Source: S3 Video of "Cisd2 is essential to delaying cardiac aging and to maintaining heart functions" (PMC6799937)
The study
The authors compare wild-type mice, mice lacking Cisd2 and transgenic mice with extra copies of the Cisd2 gene, to test what this protein does in the heart and in its ageing. Cisd2 is a small iron-sulfur protein found at the endoplasmic reticulum and the outer mitochondrial membrane. Part of the work uses heart muscle cells (cardiomyocytes) isolated from adult mice.

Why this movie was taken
It is one of three matching movies, one per genotype (wild type, knockout, transgenic), of calcium in isolated, spontaneously beating cardiomyocytes. This one is the Cisd2 transgenic, from a 3-month-old male. Cells are loaded with the calcium dye Fluo-4 AM (green, brighter when cytosolic calcium rises) and filmed by confocal microscopy; the paper gives 100 measures per second for this experiment. Single panel, no drug mentioned. The file has 144 frames, of which about 48 are distinct, so some are repeats. No clock or scale bar is visible in the first and last frames, and playback speed is not stated.

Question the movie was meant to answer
How does cytosolic calcium change over time and across a cardiomyocyte of this genotype, and how large are any changes?

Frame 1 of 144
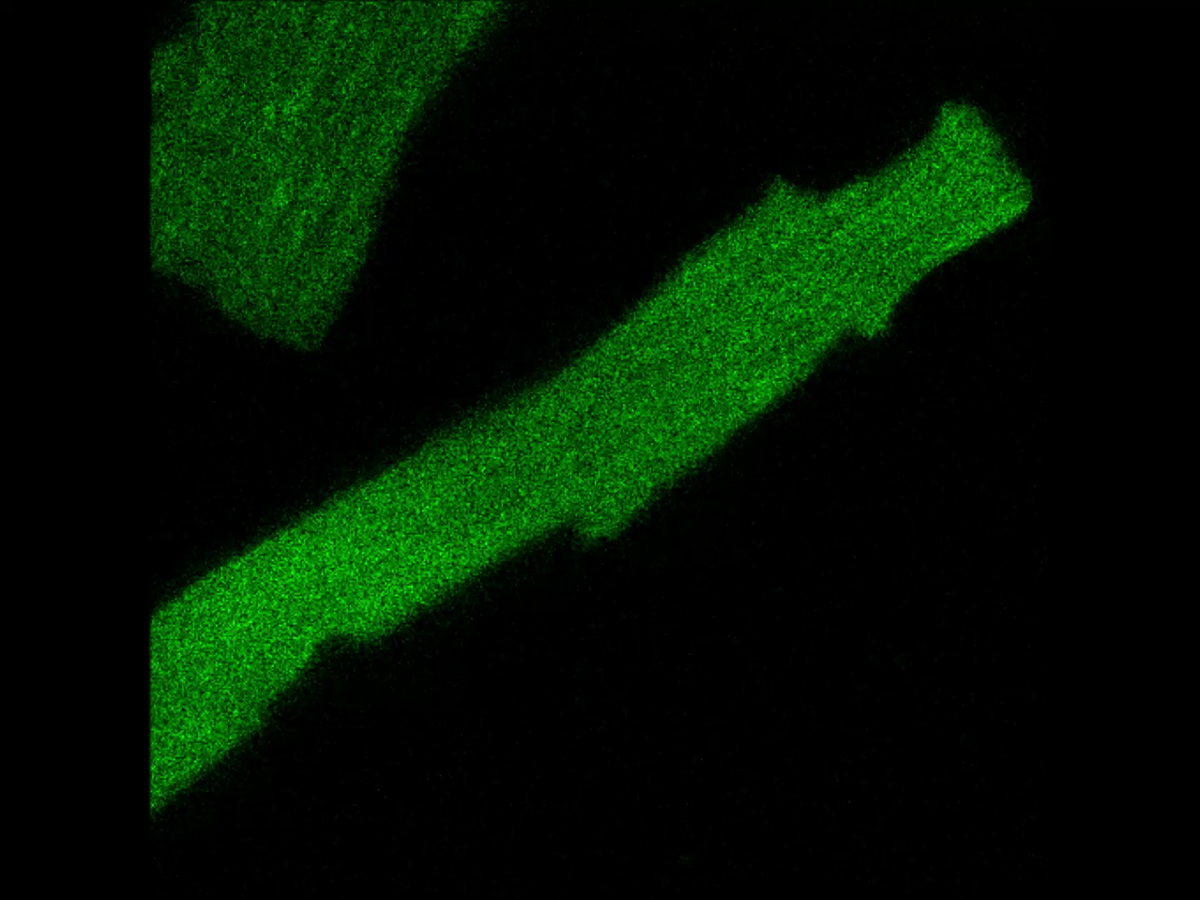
An adult ventricular-type cardiomyocyte, rod-shaped with a blunt end, lies across the field beside part of a second cell. The short steps along its flanks are probably former intercalated-disc sites, where it was joined to neighbours before isolation. In such cells, an action potential normally opens L-type calcium channels along the surface and T-tubules. The small influx triggers ryanodine receptors to release far more calcium from the sarcoplasmic reticulum, almost synchronously along the cell, and the myofilaments shorten. SERCA then pumps calcium back while the sodium-calcium exchanger expels the rest, allowing relaxation. Cisd2 has been reported to bind the cardiac pump Serca2a directly [PMC7731030], so extra copies could affect reuptake; the movie shows how large, fast and uniform the calcium changes are in the transgenic cell.

At this moment the main cell shows no spark or sharp front, but its Fluo-4 signal is uneven: a band around the last flank step is about a quarter brighter than the free-end half, and the signal drops again toward the field edge. The band could be the tail of a local release, or thicker or better-loaded cytoplasm; uneven loading could also explain the neighbour's dimmer signal. One frame of a non-ratiometric dye cannot establish whether the cell is at rest; later frames must show whether the band fades.

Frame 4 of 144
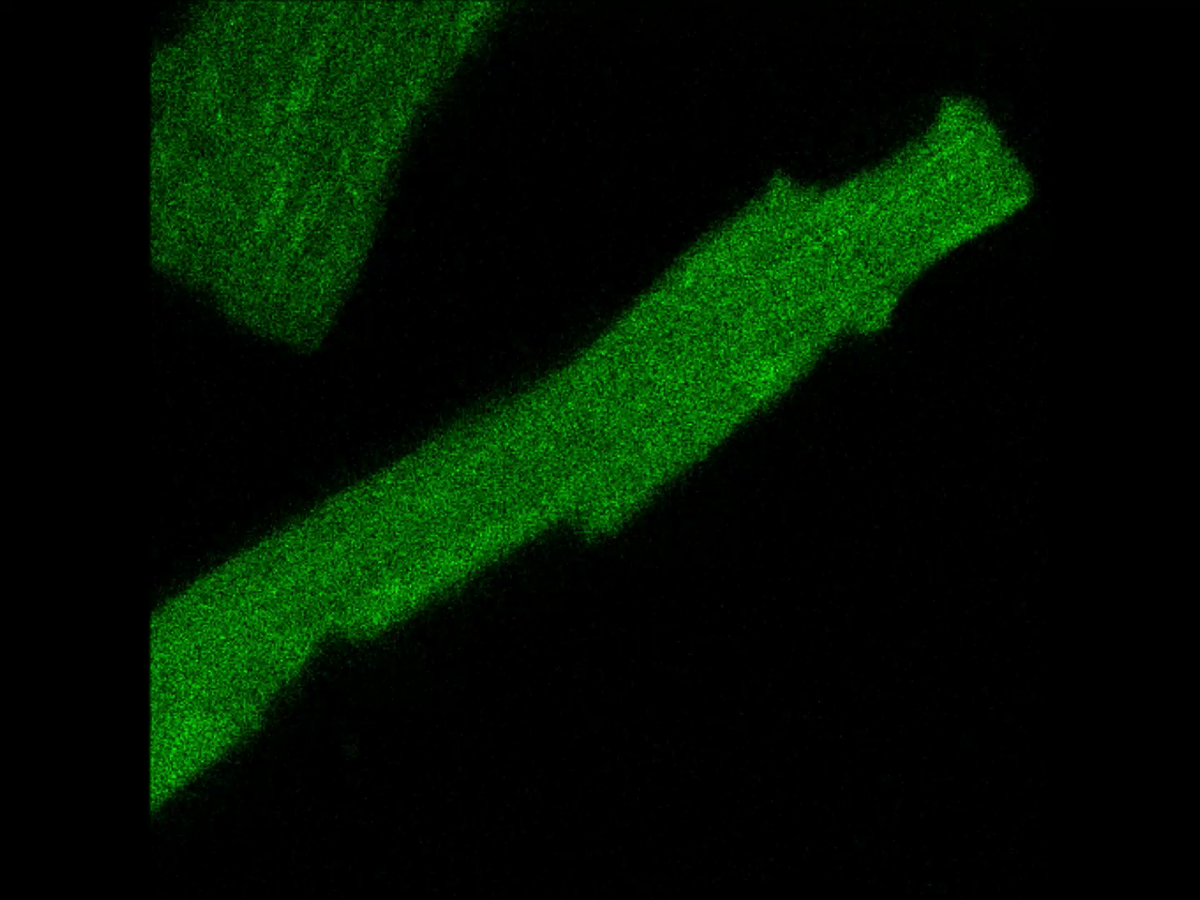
The main cardiomyocyte is probably clearing the last of an earlier calcium release. Fluo-4 falls only in the band that stood out around the last flank step, from roughly a third above its new level to that level, while the free-end half and the stretch at the very edge of the field hardly change. So the band was not fixed structure: SERCA was probably still returning calcium to the sarcoplasmic reticulum there, helped by the sodium-calcium exchanger. The free end pushes out very slightly, by about half a percent of the visible length, as expected if the myofilaments are letting go.

A fall confined to one band means that the cell was not recovering everywhere at the same time. The earlier release therefore either came late in this part or was local to it; a residue left by a front that had already swept the rest would look like this. The neighbour dims by only about one percent, so bleaching or a change in illumination cannot account for the fall. Repeated frames make this a single recorded step, and whether Cisd2 dose affects the decline cannot be judged here.

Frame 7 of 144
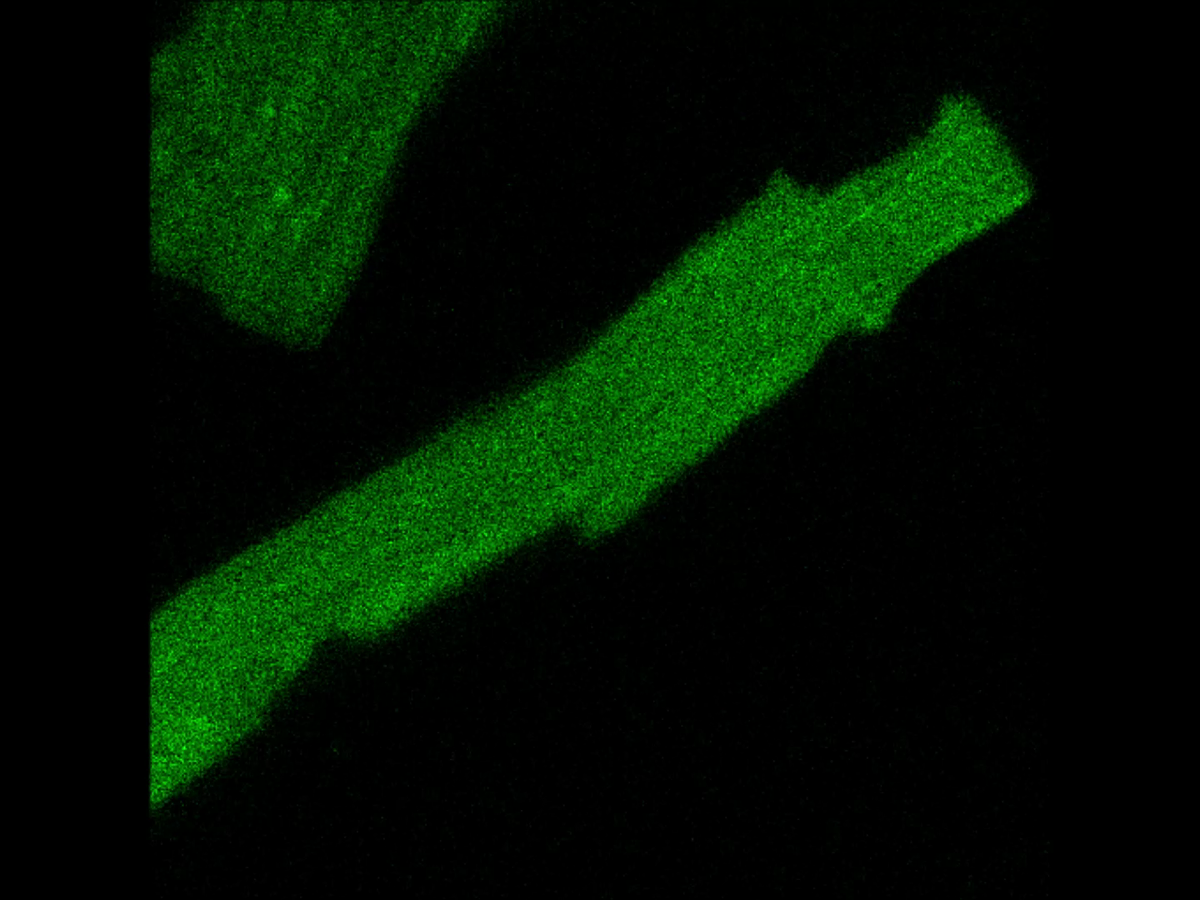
The main cardiomyocyte has probably reached, or come close to, its resting calcium level. Its Fluo-4 signal no longer falls clearly, no front crosses it, and its free end holds its position, so the myofilaments show no new shortening. At rest, SERCA and the sodium-calcium exchanger balance the small leak through ryanodine receptors and the surface membrane. The signal is now nearly the same along the whole cell, and the slight brightness that remains along one flank has kept the same strength relative to the cell centre, as fixed differences in thickness or dye loading would.

In the neighbour, one or two small spots stand out against a dim cytosol. A calcium spark, a brief opening of a ryanodine receptor cluster, should appear and vanish, but these spots were already present in the two earlier recorded images and only flicker in strength. Dye held in organelles, sampled noisily, explains them better. This interval contains only one new recorded image, so the plateau is provisional.

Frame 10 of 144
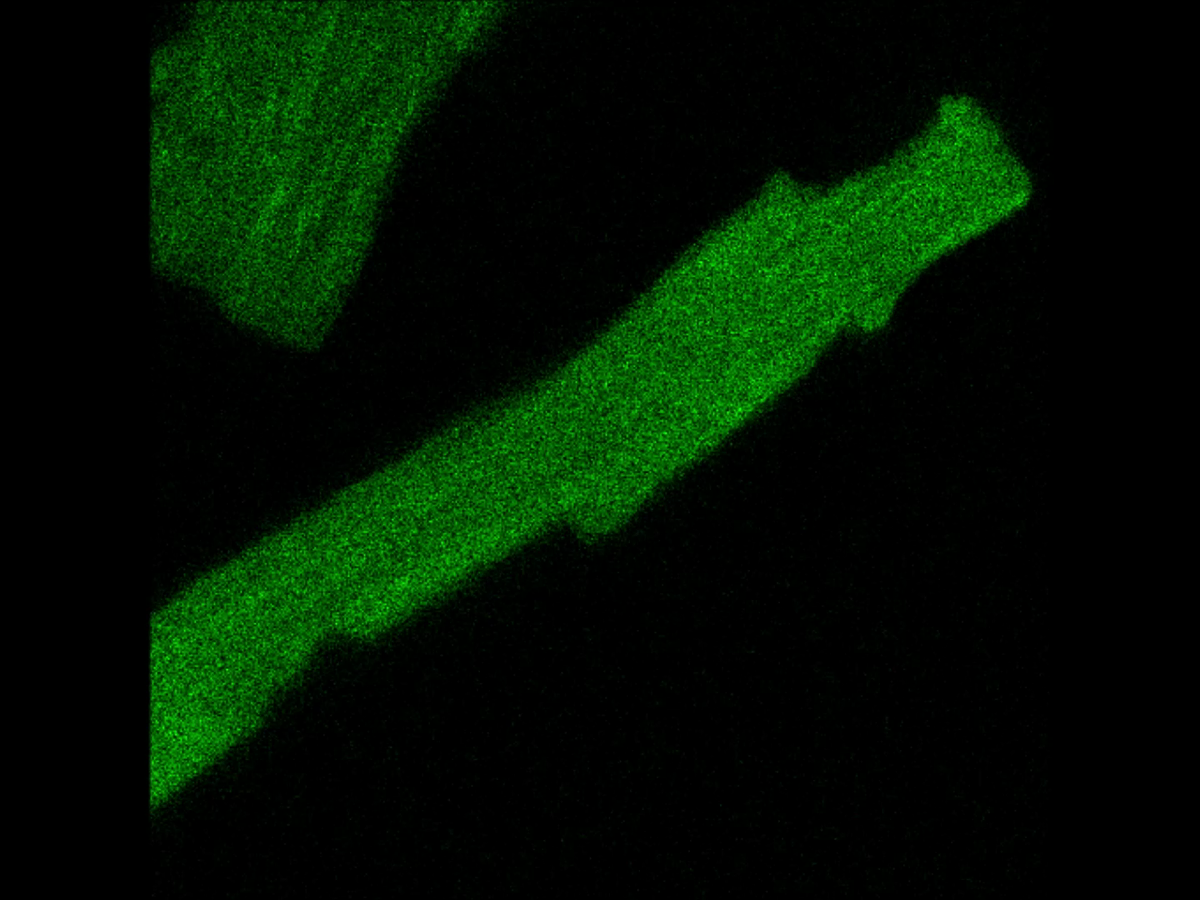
The main cardiomyocyte stays quiet, which strengthens the reading that it is between beats. Its Fluo-4 signal remains broad and within a few percent of its previous level along the whole length, and the free end has not pulled in, so there is no sign of release from the sarcoplasmic reticulum, either cell-wide or local, or of myofilament shortening.

In the neighbour, the small bright spots are still there at the same places, one of them a little weaker than before. They therefore fail the test for calcium sparks, which in cardiomyocytes usually fade within tens of milliseconds as calcium diffuses away and is pumped back; dye concentrated in organelles is the likelier source, with noise changing their apparent strength. Faint streaks run along that cell's long axis, probably following the rows of myofibrils and mitochondria. They do not move, so they are not evidence of a calcium wave, and this cell, too, is at rest.

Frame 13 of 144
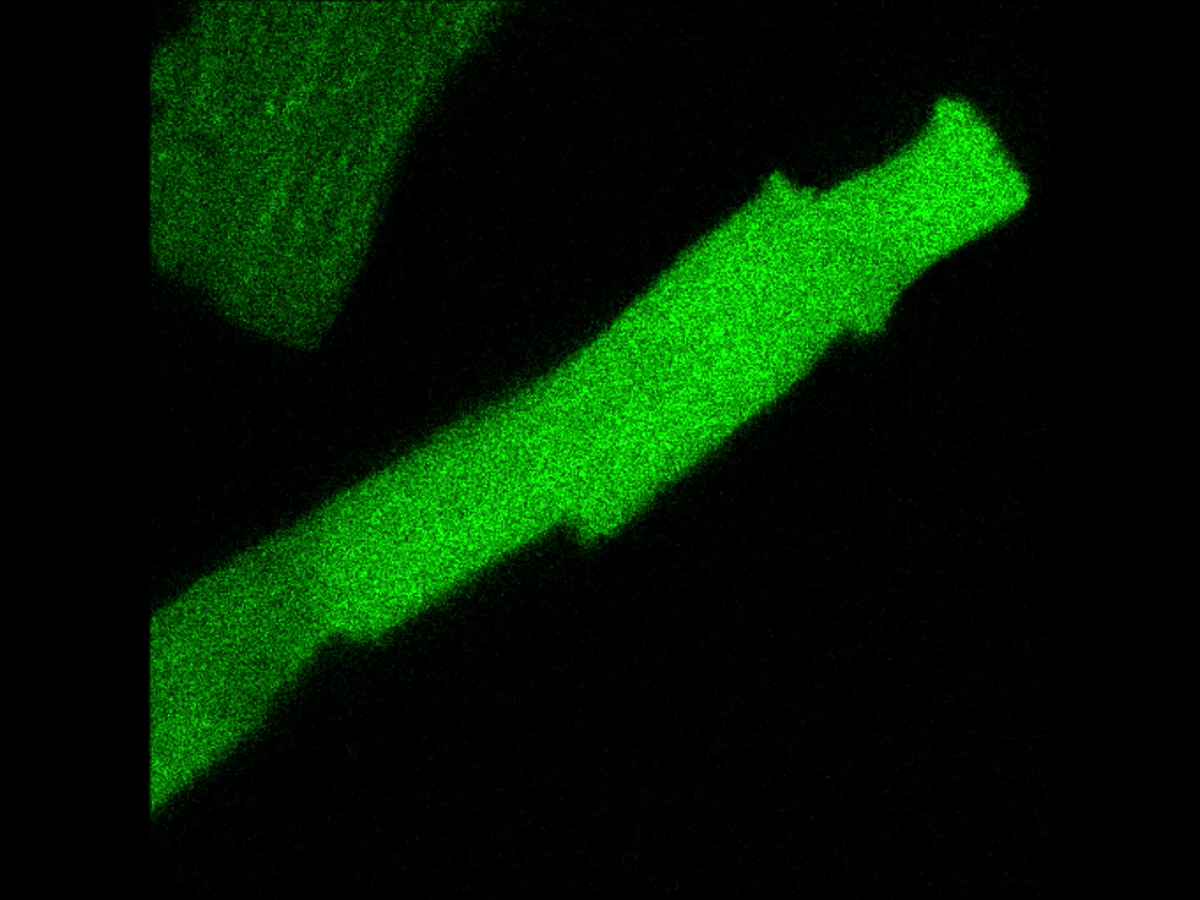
The main cardiomyocyte has released calcium over most of its length and is just starting to contract. Fluo-4 rises strongly from the free end to near the last flank step, while the stretch beyond that, toward the end leaving the field, stays near its resting level. The free end and flank projections have pulled in slightly, so calcium is reaching troponin. The earlier quiet spell was therefore diastole. The neighbour stays dim, ruling out a change in illumination.

An action potential normally triggers release almost together along the cell, so the sharp, crosswise boundary suggests a front travelling from the free end, with ryanodine receptors igniting the next clusters by calcium-induced calcium release. Because the rise fills one recorded step, neither origin nor direction was seen. Alternatives are delayed release in that region, an image scanned during the upstroke, or a cell junction at the step; whether the dim stretch brightens next will help decide.

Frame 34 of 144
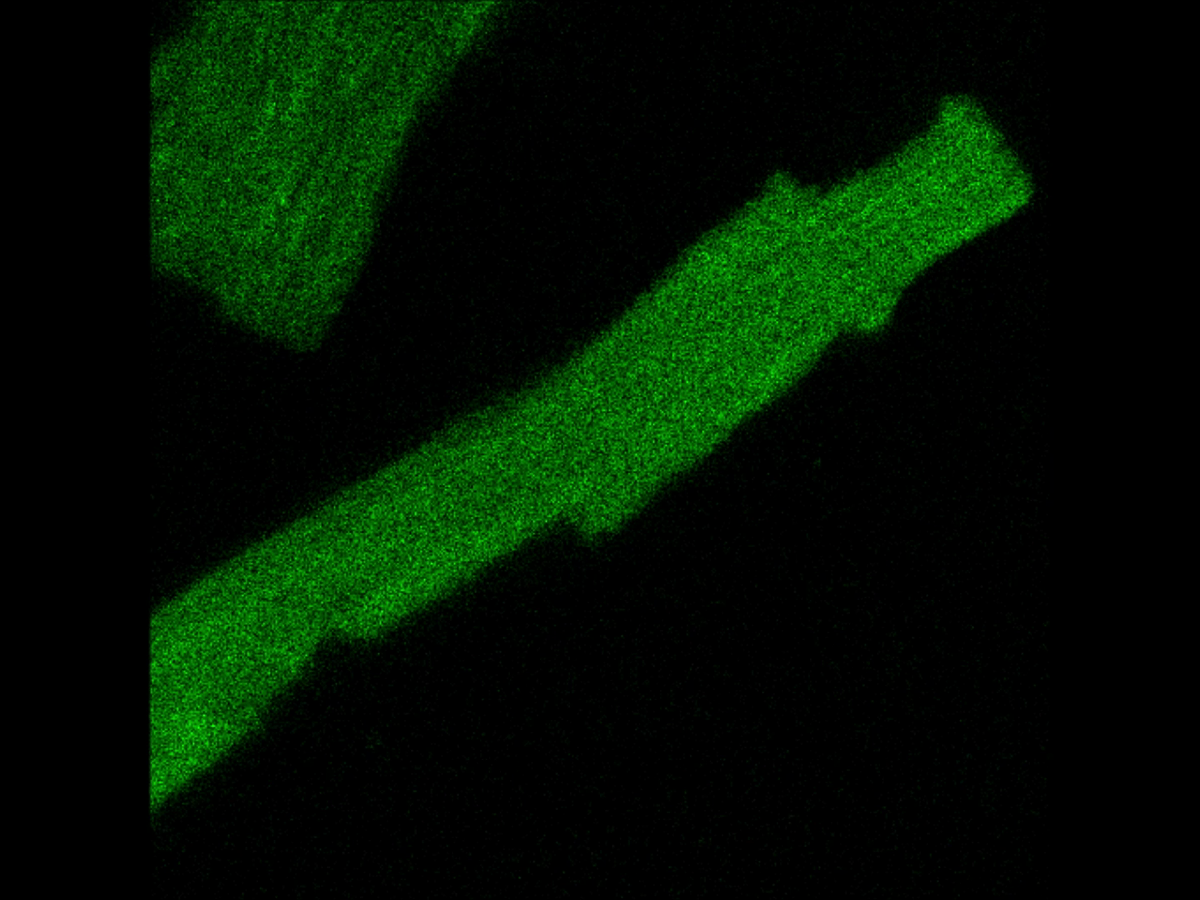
The main cardiomyocyte has finished one calcium cycle, run a second and is again at rest. The first release did reach the stretch beyond the last flank step: one recorded image after the rest of the cell peaked, that stretch rose to about 1.7 times its resting Fluo-4 signal while the free-end side had nearly cleared. That order fits a calcium wave moving away from the free end, each ryanodine receptor cluster igniting the next by calcium-induced calcium release.

The second release was as strong and showed an edge at almost the same place, but this time the far stretch did not follow. One image later a faint residue, about a tenth above rest, remained just before the flank step, and calcium beyond it was still resting. The wave therefore probably died there. The far sarcoplasmic reticulum may not have refilled, its ryanodine receptors may still have been refractory, or the step may mark a weak junction with another cell.

Most of each local rise is cleared within one recorded step, presumably by SERCA and the sodium-calcium exchanger. A transient falling this completely implies recorded images well over 10 ms apart.

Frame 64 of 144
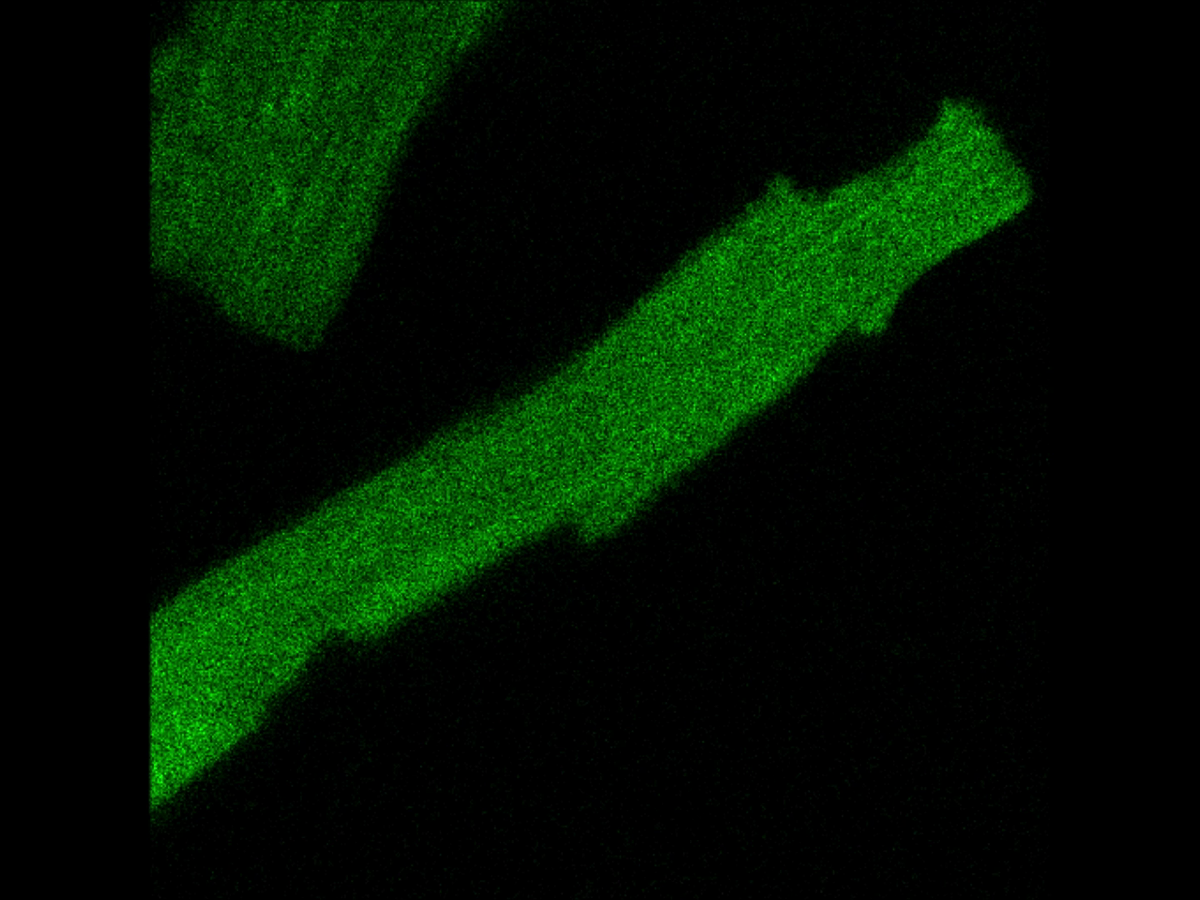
The cardiomyocyte releases calcium three more times, and whether the wave enters the far stretch now alternates. In the first and third releases Fluo-4 is high as far as the last flank step; one recorded image later that region has nearly cleared and the stretch beyond stands at about 1.7 times rest, then falls too. In the second, the rise covers only the free-end half, with a sharp edge in the middle. One image later a fading band remains just before the flank step, about 1.5 times rest, and the far stretch stays at rest.

The edge therefore moves from beat to beat, as a travelling front would, whereas the place where waves fail stays put. Every second wave is blocked there, as if the far stretch needs about two cycles to recover, through a slower refill of its store or ryanodine receptor recovery, or because it is a weakly coupled second cell.

In the third release the free end is already dim, its signal rising smoothly toward the middle, so it had fired first and was recovering behind the front. Resting signal shows no build-up, so SERCA and the exchanger probably keep pace. The neighbour does not fire.

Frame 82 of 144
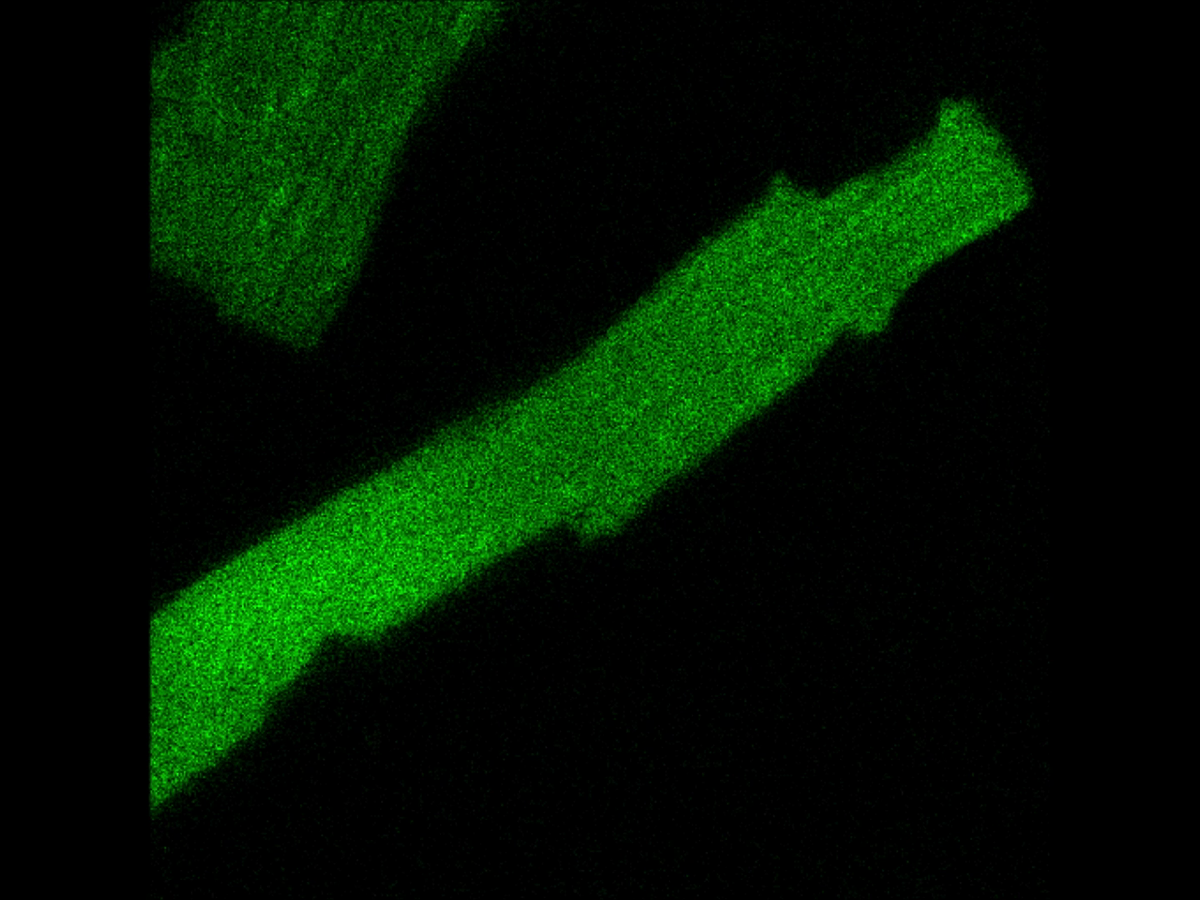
The main cardiomyocyte now starts its calcium waves away from its end and sends them both ways. In the first of two releases the narrow neck is already dimmer than the free end and the middle on either side, as expected if ryanodine receptors opened first near the neck. That wave ends at the last flank step; one recorded image later only a residue of about a tenth remains there, and the far stretch has not fired.

In the next release only the middle is bright, with sharp edges on both sides and resting calcium beyond each. The free-end edge is tilted quite differently from the other, as two fronts moving apart would be when recorded by one scan. One image later the middle has nearly cleared, a fading band lies toward the last flank step, and the free end is slightly raised, the tail of its own later release. The far stretch is only just above rest, so the front has reached the step without clearly crossing it.

The blocking site at that step still holds in the first cycle, so a weak junction remains possible. Resting signal and strong releases persist, so the store probably refills each time. The neighbour stays quiet.

